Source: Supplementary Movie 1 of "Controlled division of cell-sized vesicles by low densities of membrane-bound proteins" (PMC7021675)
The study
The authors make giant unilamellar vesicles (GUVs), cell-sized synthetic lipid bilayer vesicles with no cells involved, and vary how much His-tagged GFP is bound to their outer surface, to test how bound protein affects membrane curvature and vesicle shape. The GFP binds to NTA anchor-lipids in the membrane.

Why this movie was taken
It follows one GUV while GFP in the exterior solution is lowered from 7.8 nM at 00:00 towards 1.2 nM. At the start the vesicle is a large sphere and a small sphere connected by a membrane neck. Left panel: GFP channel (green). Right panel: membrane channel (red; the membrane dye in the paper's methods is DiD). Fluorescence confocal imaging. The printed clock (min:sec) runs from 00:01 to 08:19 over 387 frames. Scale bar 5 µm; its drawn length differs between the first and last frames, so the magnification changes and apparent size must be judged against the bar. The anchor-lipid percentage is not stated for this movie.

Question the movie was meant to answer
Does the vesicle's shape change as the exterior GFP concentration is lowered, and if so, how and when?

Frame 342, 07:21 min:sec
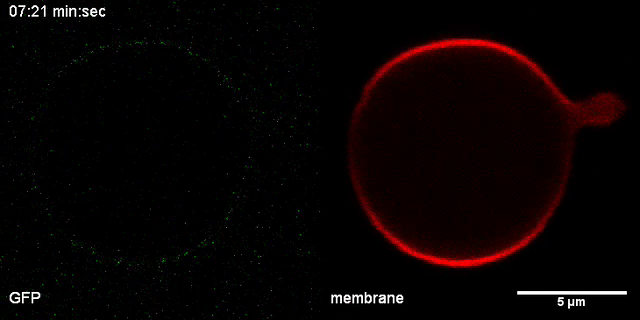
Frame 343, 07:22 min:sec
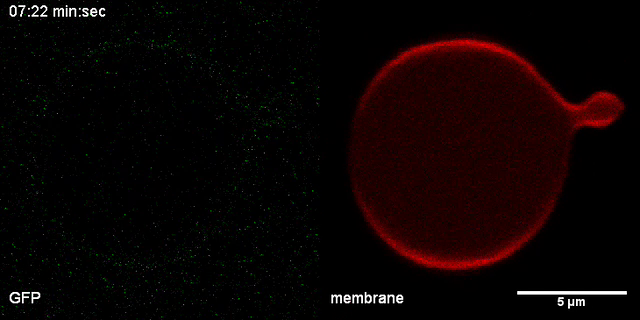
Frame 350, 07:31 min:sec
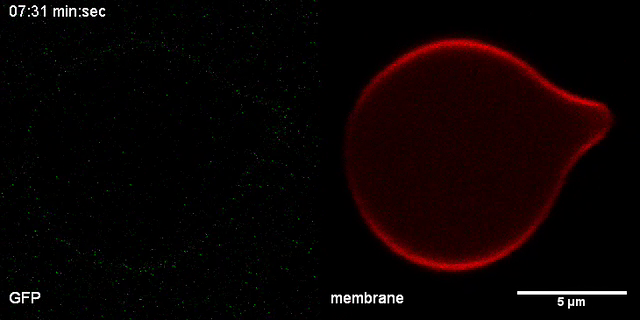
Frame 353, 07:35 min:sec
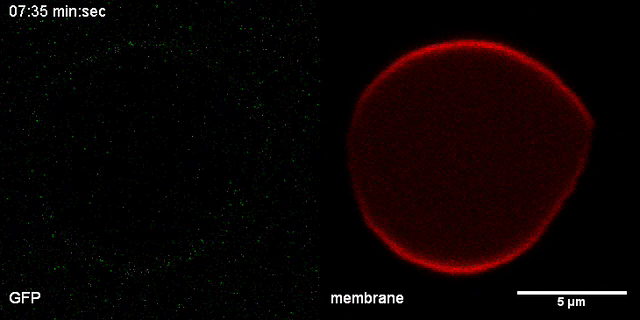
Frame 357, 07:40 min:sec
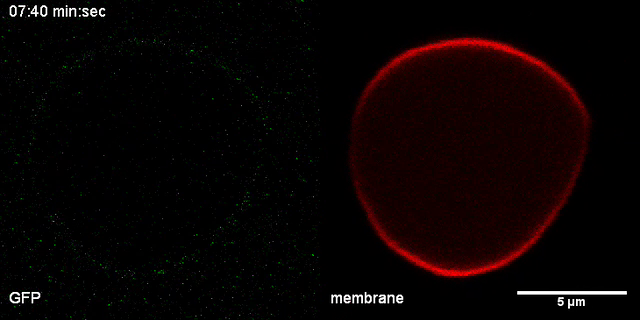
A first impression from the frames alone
The neck disappears before the bud tip retracts, and the collapse takes only seconds after minutes of slow widening. Seen: neck walls are about 0.6-0.7 µm apart up to 07:27 and the waist is almost gone by 07:28-07:30 with the tip still extended. The tip has pulled in about 0.5 µm by 07:31, and only a blunt corner remains at 07:35. The contour stays continuous. Inference: the open-necked branch ends at an instability, after which bending energy drives relaxation limited by water flow. The order suggests that the constriction, not tension pulling on the tip, held the bud out.

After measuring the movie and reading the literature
Vesicle bud's neck widens slowly, then suddenly collapses
In the one lipid vesicle filmed while bound protein was washed off, the neck joining bud and body widened slowly for about two minutes to roughly two thirds of a micrometre, then opened fully within about two seconds, and only after that was the bud pulled into the body.

What is missing comes first: this is 1 of 1 vesicle and one collapse, the two other movies opened contain no neck opening, and hysteresis, light dose, GFP coverage, stability and dynamics are untested.

A lipid vesicle with a small bud, held out by GFP bound to its outer face, loses its bud as the GFP is washed away. The first reader said the neck vanishes before the bud tip retracts, in seconds after minutes of slow widening. Both parts are in the pixels.

For about five minutes the neck is at the resolution limit (outer waist 0.84 um). It then widens to about 1.2 um while the bud narrows and the tip moves slightly outward. In zoomed frames 340-347 the walls at the waist stay about 0.68 um apart. At frame 348 they are 1.13 um apart, equal to the bud; at 349 no waist remains, yet the tip has not moved in. It retracts 0.54 um at frame 350 and about 1.4 um by 352. Total length gives the same order, and the images agree by eye. Phase-contrast snapshots of the same vesicle show the open neck and pear, so an optical-section effect is unlikely.

Is it an instability? I solved the standard bending-energy shape equations at fixed area and volume. In 4 of 4 volume ratios, the neck opens as spontaneous curvature falls, until the branch turns back at about 0.66 of the closed-neck value. The computed neck there is 0.57-0.69 um, close to the measured 0.68 um. Other results go against a full match: computed lengthening is about 1 um and measured about 0.3 um; the computed bud is wider; the displayed GFP signal does not drop at the collapse; and the estimated fold, 2.6 nM, lies above the 1.2 nM the paper gives before the collapse.

The claim that constriction rather than tension held the bud out does not follow from the order of events, and that water flow sets the speed is untested.

The jump begins 11-12 s after the operator zoomed in, raising light dose per area, so a light trigger for the last step cannot be ruled out, though widening began well before.

The paper reports the sequence in words and snapshots: opening from 06:51, transient pear, retraction complete after 07:36. It gives the closed-neck stability rule but, in what I read, no kinetics and no end point of the open-neck branch. Bud reabsorption is known from light-switchable vesicles, and discontinuous budding is, from memory, established theory. This is a quantitative case of a known kind. The decisive test is to raise GFP just before and after the jump, at constant light dose.

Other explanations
1. Smooth following of GFP loss, no instability (about 10%): against it, waist 1.20 +/- 0.08 um is flat over 340-347 and then changes wholly in 2-4 frames; for it, coverage cannot be read from a display-scaled channel.
2. Light dose from the zoom at 07:17 triggered or hastened the jump (about 20%, as sole or contributing trigger; compatible with a fold): collapse starts 11-12 s after magnification rose 1.8-fold, roughly 3.3-fold more scanning per area if power was unchanged (inference), and the displayed GFP does not fall then. Against it as sole cause: neck widening and bud narrowing began over a minute earlier.
3. Optical-section or rotation artefact (under 3%): neck-open and pear shapes also appear in phase contrast, which is not an optical section, in Supp. Fig. 4, and the bud does not return.
4. Rise in membrane tension pulling the bud in (about 5%): the vesicle is visibly non-spherical afterwards (supplied frames 353-387), which argues against high tension, and washout was at constant osmotic conditions. Tension was not measured.
5. Magnification error: apparent radius and length shift about 3-4% at the zoom, but the collapse lies wholly inside the zoomed segment.

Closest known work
PMC7021675 (source, opened in part): same event and sequence. Left as new: the waist and tip kinetics, their order, and the match of waist size to a computed fold.
PMC6096984 (nearest other paper, opened in passages): azobenzene-induced buds on GUVs readsorbed under blue light in about 2 min, with a diagram of open and closed necks; same kind of retraction, different trigger, no waist/tip kinetics in the passages read.
PMC10784401 (opened in passages): theory of closed-neck stability against opening; does not, in the passages read, treat the open-neck end point.
PMC13108887 (abstract opening only, not opened): phase-field model with area-difference elasticity, prolate to pear to fission.
Recalled, not checked: spontaneous-curvature and area-difference theory of the early 1990s (Seifert, Berndl, Lipowsky; Miao and colleagues) already describes discontinuous budding and hysteresis. The fold is therefore probably textbook.

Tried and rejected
GFP coverage against time as a quantitative axis: rejected, because measured exterior signal rises (0.45 to 1.79) while GFP is washed out, so the channel is probably display-scaled. Spectral minimisation of the shape energy diverged or gave resolution-limited necks, and a prolate start landed on a wrong branch; none is used. First extension to other volume ratios failed and was redone with smaller steps. Some frames segmented the wrong object in a check (apparent radius near 1) and were excluded in a check. Equatorial silhouette area across the zoom was not used, because calibration and blur change there. Searches found no paper reporting waist and tip kinetics of bud retraction; the search covers only titles and abstracts of open papers.

